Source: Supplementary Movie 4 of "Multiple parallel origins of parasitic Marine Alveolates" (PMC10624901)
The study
The authors collect Marine Alveolates (MALVs), dinoflagellate relatives known mostly from environmental rRNA sequences and thought to be parasites of protists and animals, together with free-living relatives. They image cells and sequence single-cell transcriptomes to study their evolution.

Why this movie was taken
It records the appearance of one living, uncultured cell before it was lysed for sequencing. The cell, labelled Ichthyodinida sp. 3 (MALV-I), came from a near-shore plankton tow (20 µm mesh) at Piscadera Bay, Curaçao, in February 2023. It was picked with a glass micropipette and washed in filtered water. Single panel, transmitted light microscopy, no stain or fluorescent marker and no experimental treatment; colours are those of the camera image. The methods list DIC objectives (40× and 63×) and a Sony α7 R camera, but not which was used here. No clock or scale bar is seen in the frames supplied; frame interval and duration are not stated.

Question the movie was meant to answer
What do the shape, surface and interior of this live cell look like, and is there any sign of a host?

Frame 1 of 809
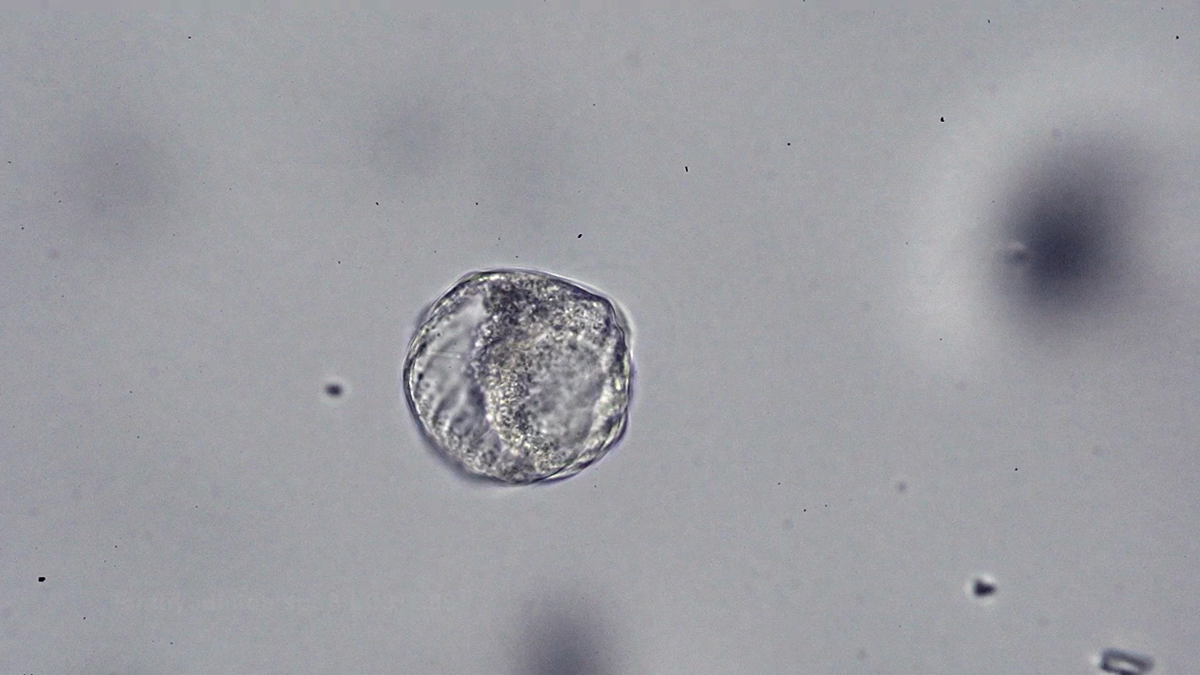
This is a single protist assigned to the Ichthyodinida (MALV-I), filmed alive before being lysed for its transcriptome. In other work, the group's best-known member, *Ichthyodinium*, grows inside fish eggs and larvae by feeding on yolk, then divides into flagellated spores that leave the host. Most of its relatives are known only from rRNA sequences, so the movie asks what this cell looks like, and whether a host accompanies it.

The cell is now rounded and apparently intact, alone in the washed seawater, with no yolk, host tissue or attached partner visible. Its boundary is slightly angular and doubled in places, especially along one flank, which suggests a folded or ridged surface; a loose envelope could look similar. Inside, refractile granules, possibly lipid or other reserves, are packed into a thick, curved band of cytoplasm. This borders a clearer compartment crossed by faint strands, probably a large vacuole. A paler, rounded area on the other side could be another vacuole or the nucleus; without a stain I cannot say. No strongly pigmented plastids stand out, and I see no flagella, though thin ones could escape detection. One frame cannot show whether the cell moves, or exclude an engulfed host remnant or a surrounding host membrane.

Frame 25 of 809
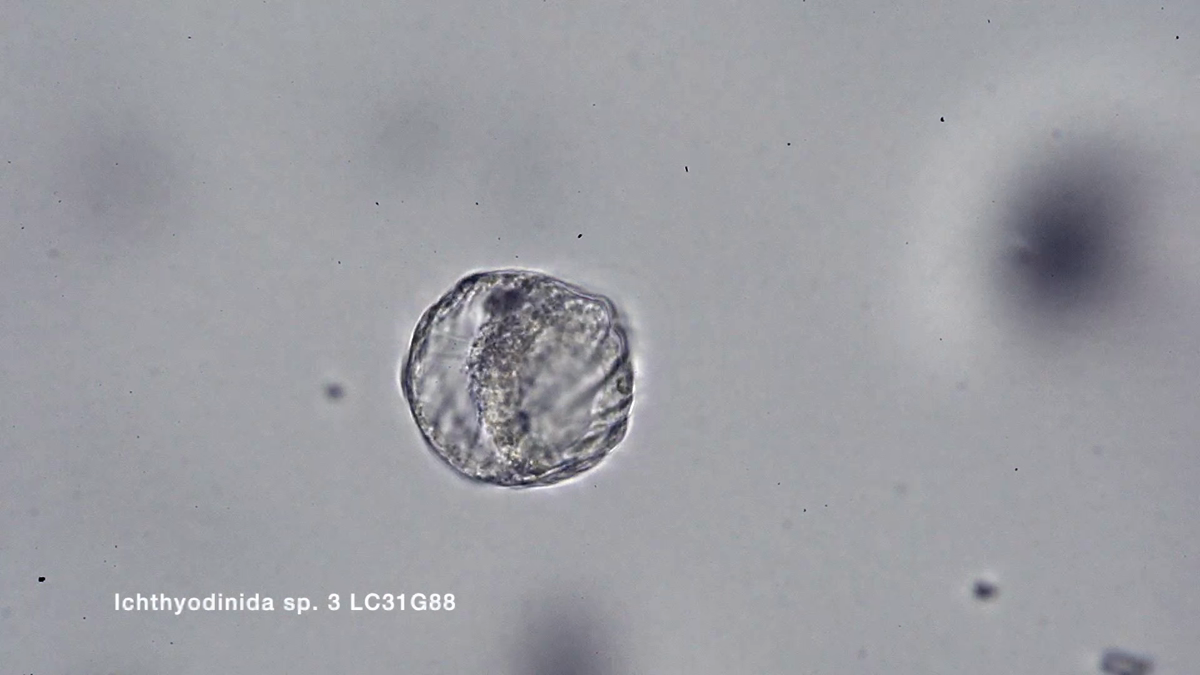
The cell holds still and keeps its rounded, angular outline. What changes is the level viewed inside it, since particles lying on the slide blur at the same time, so the shifting interior is not evidence of cytoplasmic streaming. At this level the granular cytoplasm forms a narrower curved band running from one margin to the other, with clear space on both sides. The paler area I left open as vacuole or nucleus now looks more like a second vacuole, or another lobe of the same one, because fine oblique strands or folds cross it.

A dark, rounded body comes into view at one end of the band. It could be the nucleus, a dense reserve or ingested material, and nothing here identifies it as host. The oblique lines reaching the flank strengthen the case for a folded or grooved surface, although cytoplasmic strands beneath it could contribute. No swimming or flagellar beating is visible.

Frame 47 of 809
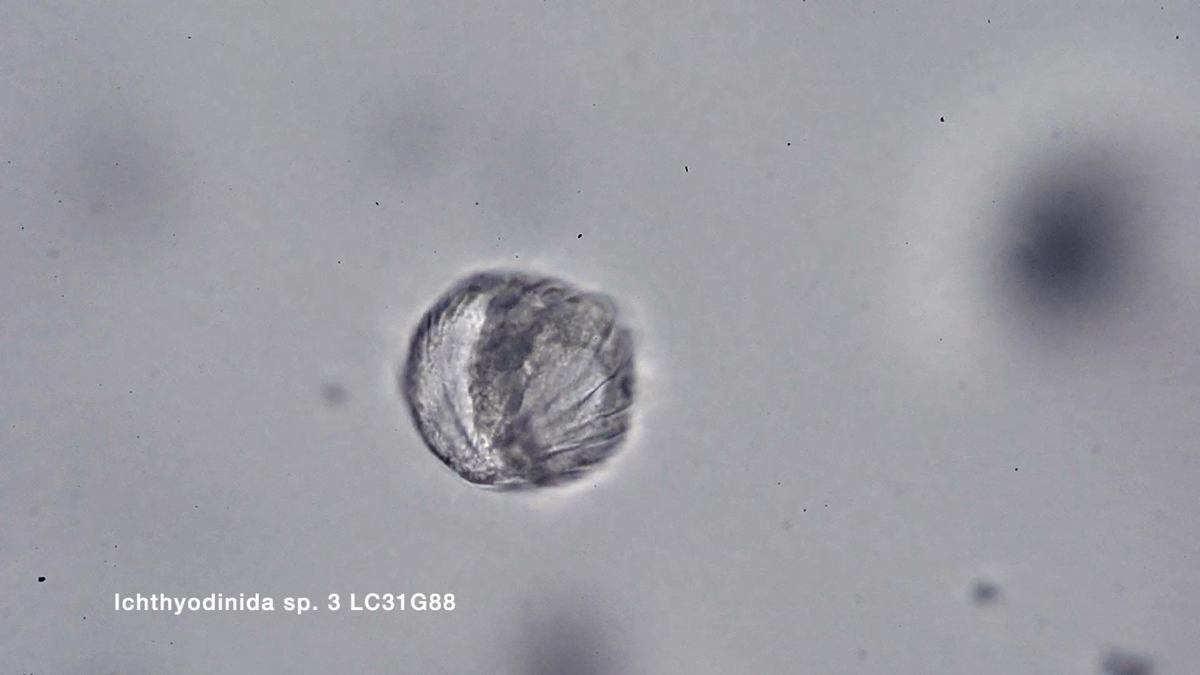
The cell itself does not visibly move or change shape; the focus passes steadily from its interior towards one face, which reveals how its surface is built. As the margin blurs, sharp lines spread like a fan across one flank, narrowing towards the end of the granular band opposite the dark body. Finer, closely spaced lines curve along the other flank. Their sharpening near the cell's face favours ridges, grooves or pleats of the cell covering, and I now think that at least some of the oblique lines I placed across the second vacuole belong to this surface.

Ridges of this kind could stiffen the cortex or hold spare membrane for growth, but a wrinkled envelope or partial shrinkage after handling would also fit. The granular band softens into a broad, dark mass, probably because it lies deeper, and the dark body merges with it, so its identity stays open. No flagella or host material appear at this level.

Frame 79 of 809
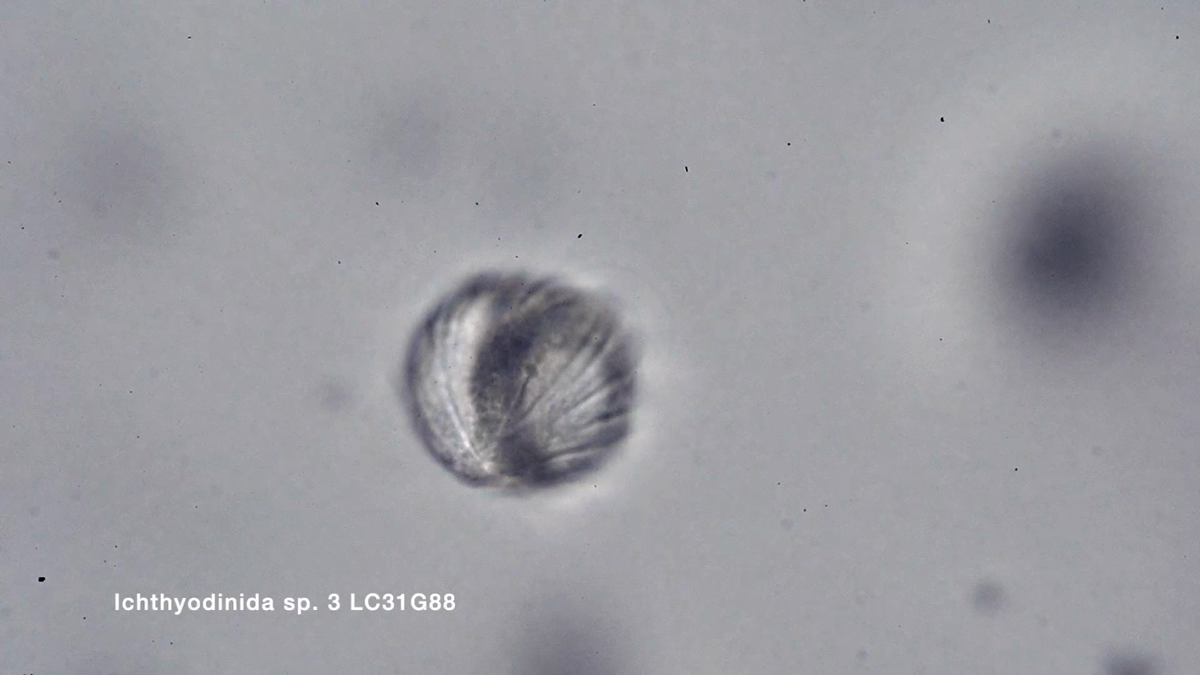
The cell stays still and keeps its shape while the focus moves closer to one face, so the new detail tells us about its architecture and not about activity. The surface lines now look like one system: the fan on one flank and a sharp line on the other both run towards the same end of the cell, like meridians meeting near a pole. The margin and interior granules blur as these lines become clearer, which strengthens the case for surface ridges or folds over strands crossing a vacuole.

A shared convergence point suggests a cortex organised around one pole, probably by underlying cytoskeleton. However, a slack covering pulled towards an attachment point would wrinkle the same way, and the uneven spacing keeps that possible. A short, dark line with a small knob at its tip lies over the granular band and also points to this pole. It could be a fold or groove; it does not visibly beat, so I would not call it a flagellum. No host is apparent.

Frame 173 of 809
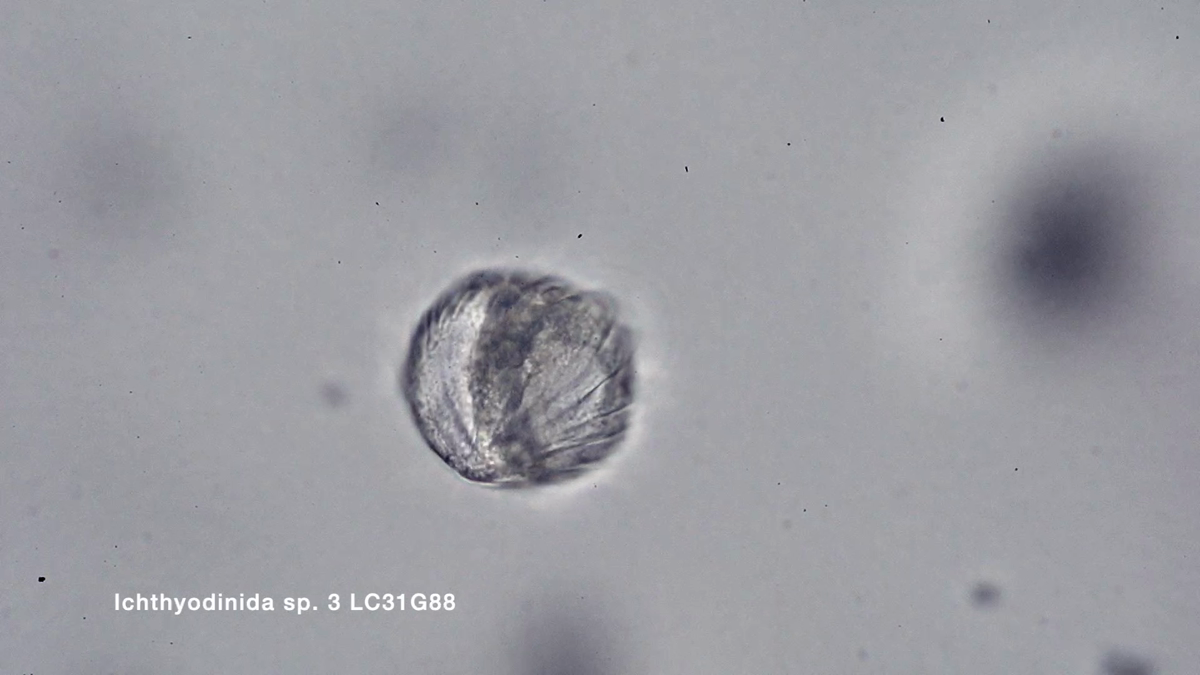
The cell remains still and holds its shape, with no visible swimming, contraction or streaming. Focus passes beyond its near face and then returns into the cell, and the same folds reappear in the same places, so they are stable structures. The short line with the knob also returns unchanged before blending into the edge of the granular band, which fits a fixed fold or strand better than a beating flagellum.

At the current level, short oblique ridges line much of the margin, and the outline is notched where some reach the edge of the fan. This suggests real surface relief around much of the cell, though a wrinkled envelope would also produce it. Fine granules stipple both pale flanks, so a thin layer of cytoplasm probably lies beneath the surface and over the vacuoles. Bright granules also cluster near the pole where the folds converge, perhaps reserves; their identity is unknown. No host is apparent.

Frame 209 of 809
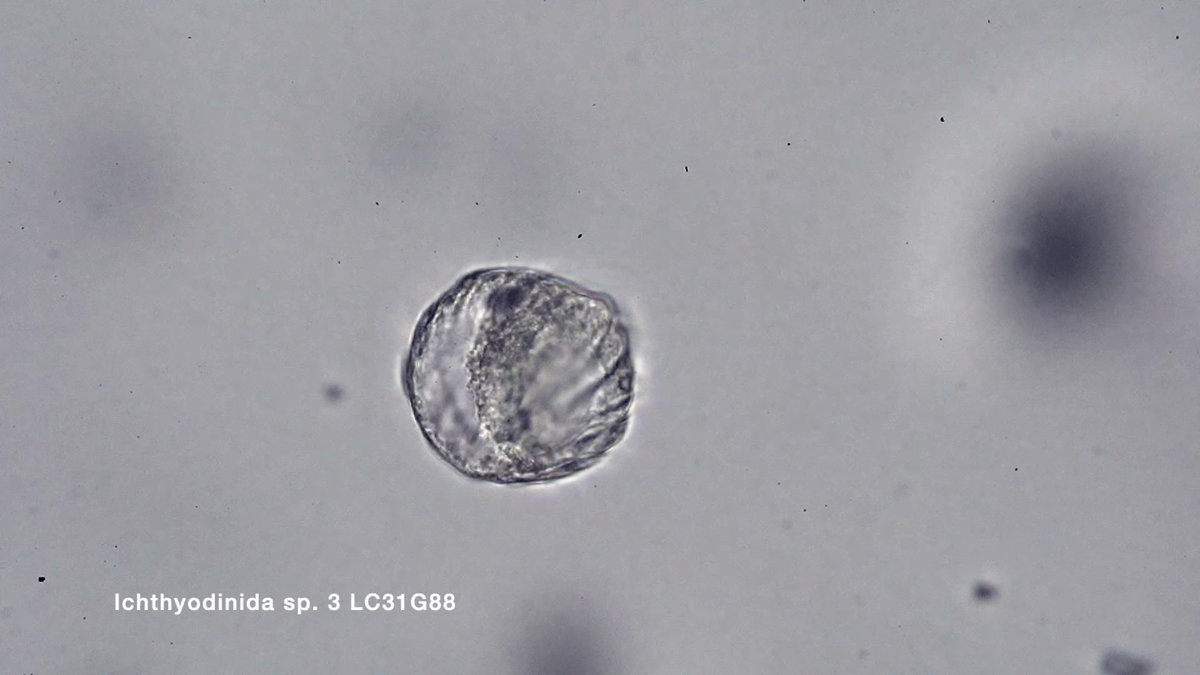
The cell still does not swim, contract or stream; focus sinks from its folded near face towards its middle, so the sequence reads as depth. The fan of folds blurs over the centre but stays sharp at the flank, where it meets a scalloped margin and a notch with a rounded lip at the shoulder nearest the dark body. That is how relief confined to the covering should behave, and it argues against the fan being strands across a vacuole. In the other clear compartment the broad oblique streaks are probably defocused folds too, but one very thin, straight line runs there from the band towards the flank. It lies well inside the margin, so it is probably a cytoplasmic thread spanning a vacuole, although a crease in the vacuole membrane could look similar.

The granular band sharpens, with beaded granules along its border with the clear compartment, probably reserves packed against a vacuole membrane. The dark body returns at the same end of the band, so it is a fixed inclusion deeper than the folds; nucleus, reserve and ingested material all remain possible. A smaller dark patch lies nearer the fold pole, also unidentified. No host is apparent.

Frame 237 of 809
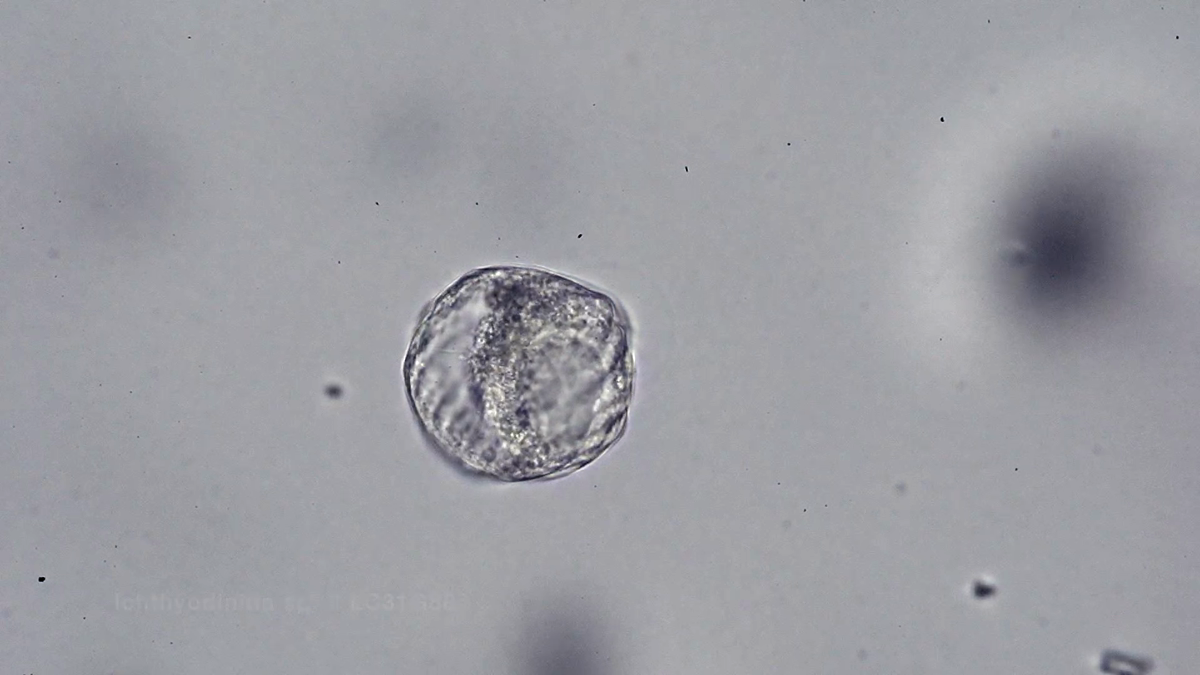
The cell stays still and keeps its form as focus sinks further, now showing how its cytoplasm is arranged around the clear spaces. The granular band sharpens into a dense column of refractile granules, and a granular arm curves from its dark-body end around the compartment on the fan side. That compartment therefore looks like a rounded, probably vacuolar space enclosed by cytoplasm, with the granules, perhaps reserves, pushed to its edges.

The thread in the other clear compartment is joined by a second one deeper in the cell, which sharpens as the first fades. Each runs well inside the margin from the band, so they are probably cytoplasmic threads crossing a vacuole at different depths, although fine creases in its membrane would look similar. The coarser oblique streaks nearer that flank also gain contrast, and may be folds of the covering on the deeper side. The dark body loses its crisp edge, so it lies mainly above this level. No streaming, flagella or host are apparent.

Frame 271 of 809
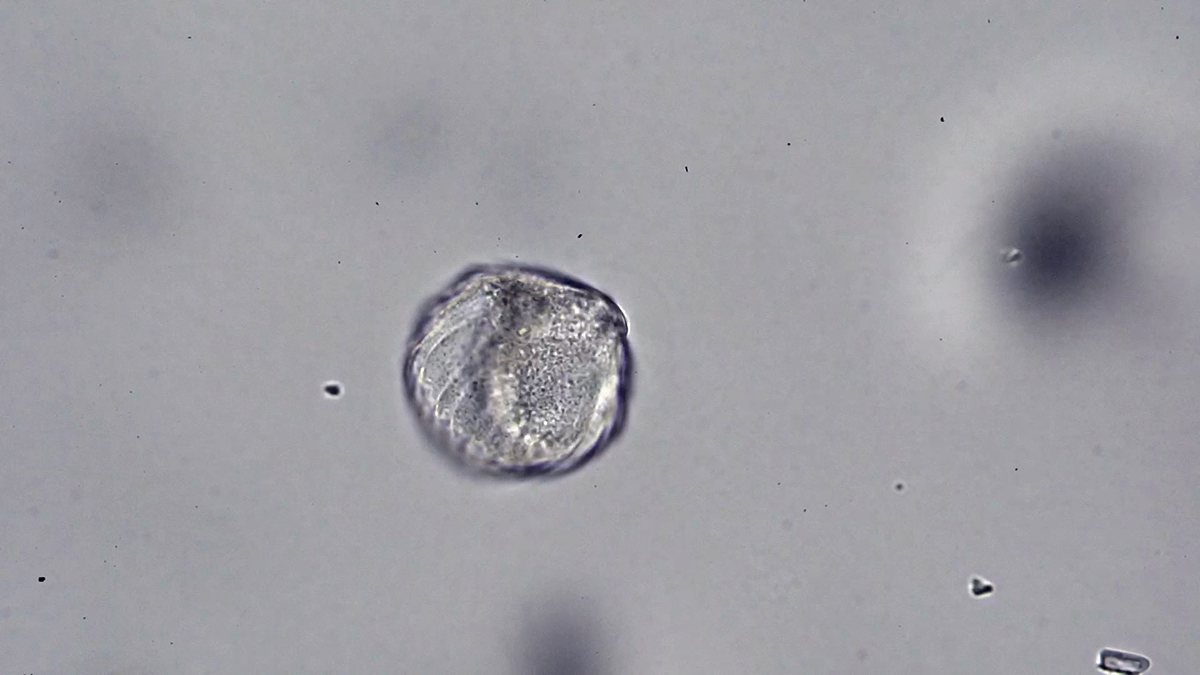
The cell again shows no swimming, contraction or streaming, although compared with its opening view at the same depth it has drifted about 2% of its width against the slide particles, probably passively. Focus sinks through its middle to the face nearest the slide, where nearby particles sharpen, and this face is folded too. Several curved ridges become crisp across the flank opposite the fan, confirming that the coarser streaks there belong to the deeper covering. The thin threads fade as the ridges sharpen, which fits my reading of them as internal strands.

The fan-side compartment is now covered by closely packed granules, appearing first beside the band and then out towards the flank. Because this follows the focus, it probably reveals a curved sheet of cytoplasm lining the vacuole's deeper side, not granules migrating. The opposite flank has only sparse, fine dots, so the granules, perhaps reserves, are unevenly distributed. A small ring-like body, about a twentieth of the cell's width, shows in the band near its dark-body end; it may be a vesicle or droplet.

At the same fan-side shoulder, a smooth lip again ends in a notch, now on the deeper side. It could be overlapping pleats, a groove or a lifted envelope. No flagella or host appear here.

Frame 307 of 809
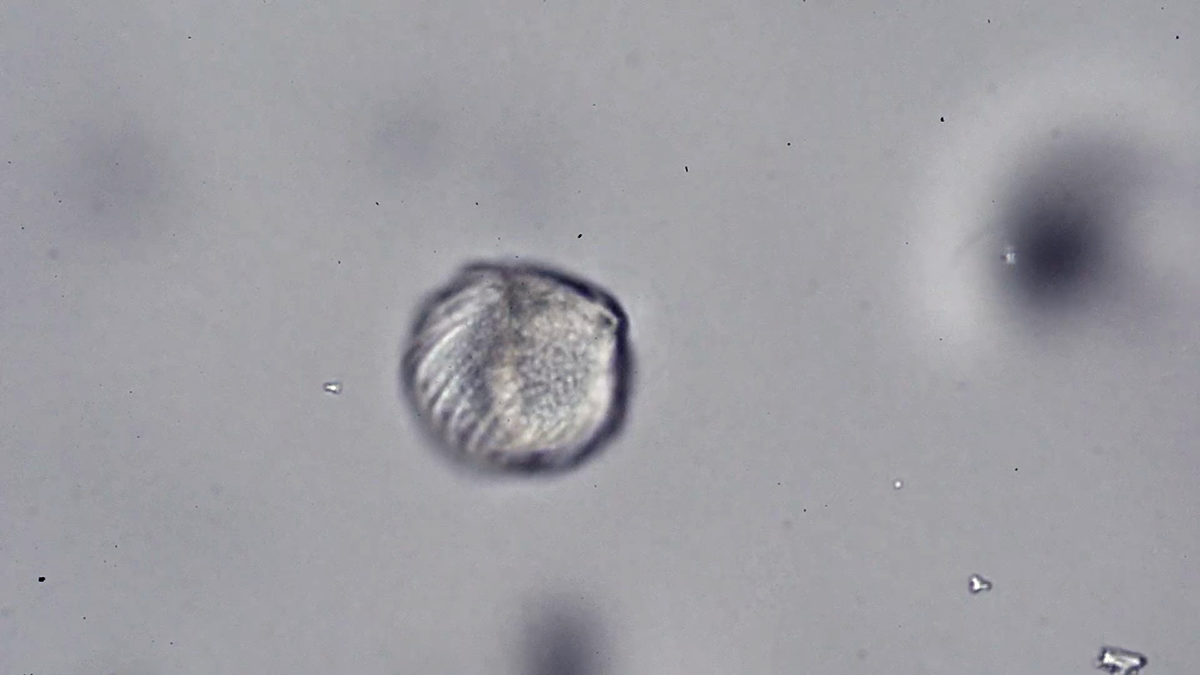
The cell stays still, and for most of this interval the focus is steady too, which gives a fairer test of internal movement. The granules in the sheet and along the band keep their positions, so no streaming is visible; they are probably held in cytoplasm and not floating free in a vacuole, although slow transport could be missed.

Focus then shifts quickly past the sharpest view of the deeper face, and the granules soften into mottling. Across the flank opposite the fan, the few curved ridges give way to a fuller series of roughly parallel, oblique stripes. Ridges can act as small lenses just out of focus, so I trust their number and direction more than their width. Their fairly regular spacing favours ordered pleats, perhaps set by the cortical cytoskeleton, but a shrinking envelope can also buckle regularly. The shoulder notch stays in place, and no flagella or host appear.

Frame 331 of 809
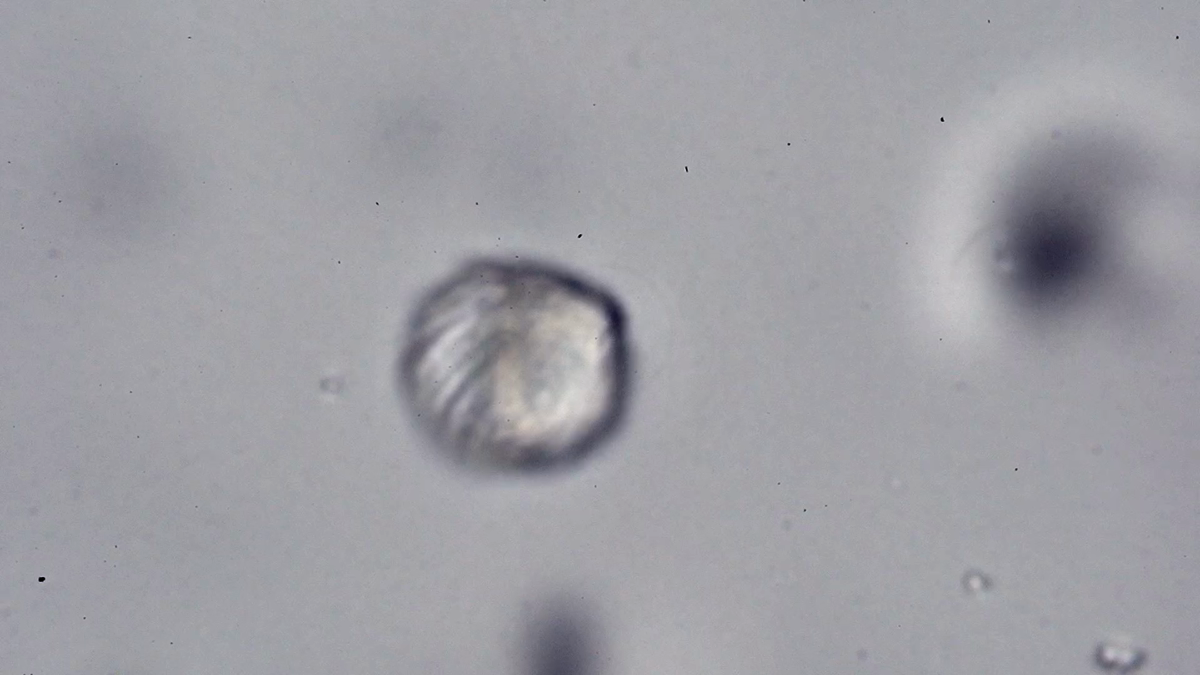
The cell stays still and keeps its outline while focus moves steadily beyond its deeper face. Slide particles blur in step, so the fading interior does not mean that granules have dispersed or dissolved.

The two sides of this face respond differently. On the fan side the granule sheet blurs into a smooth glow, and only short, oblique streaks near the fold pole show briefly before they fade too, whereas the opposite flank keeps its oblique striping. Ridges bend light strongly enough to show even out of focus, so the covering beneath the granules is probably less deeply folded, perhaps held taut by the cell contents, although the granules could mask shallow relief. Uneven folding of this kind could come from a patterned cortex or from slack gathering on one side.

The stripes also merge from about eight into about six broader bands, so their number can be trusted only close to focus; their direction holds up. The shoulder notch fades into the dark margin, and no flagella or host appear.

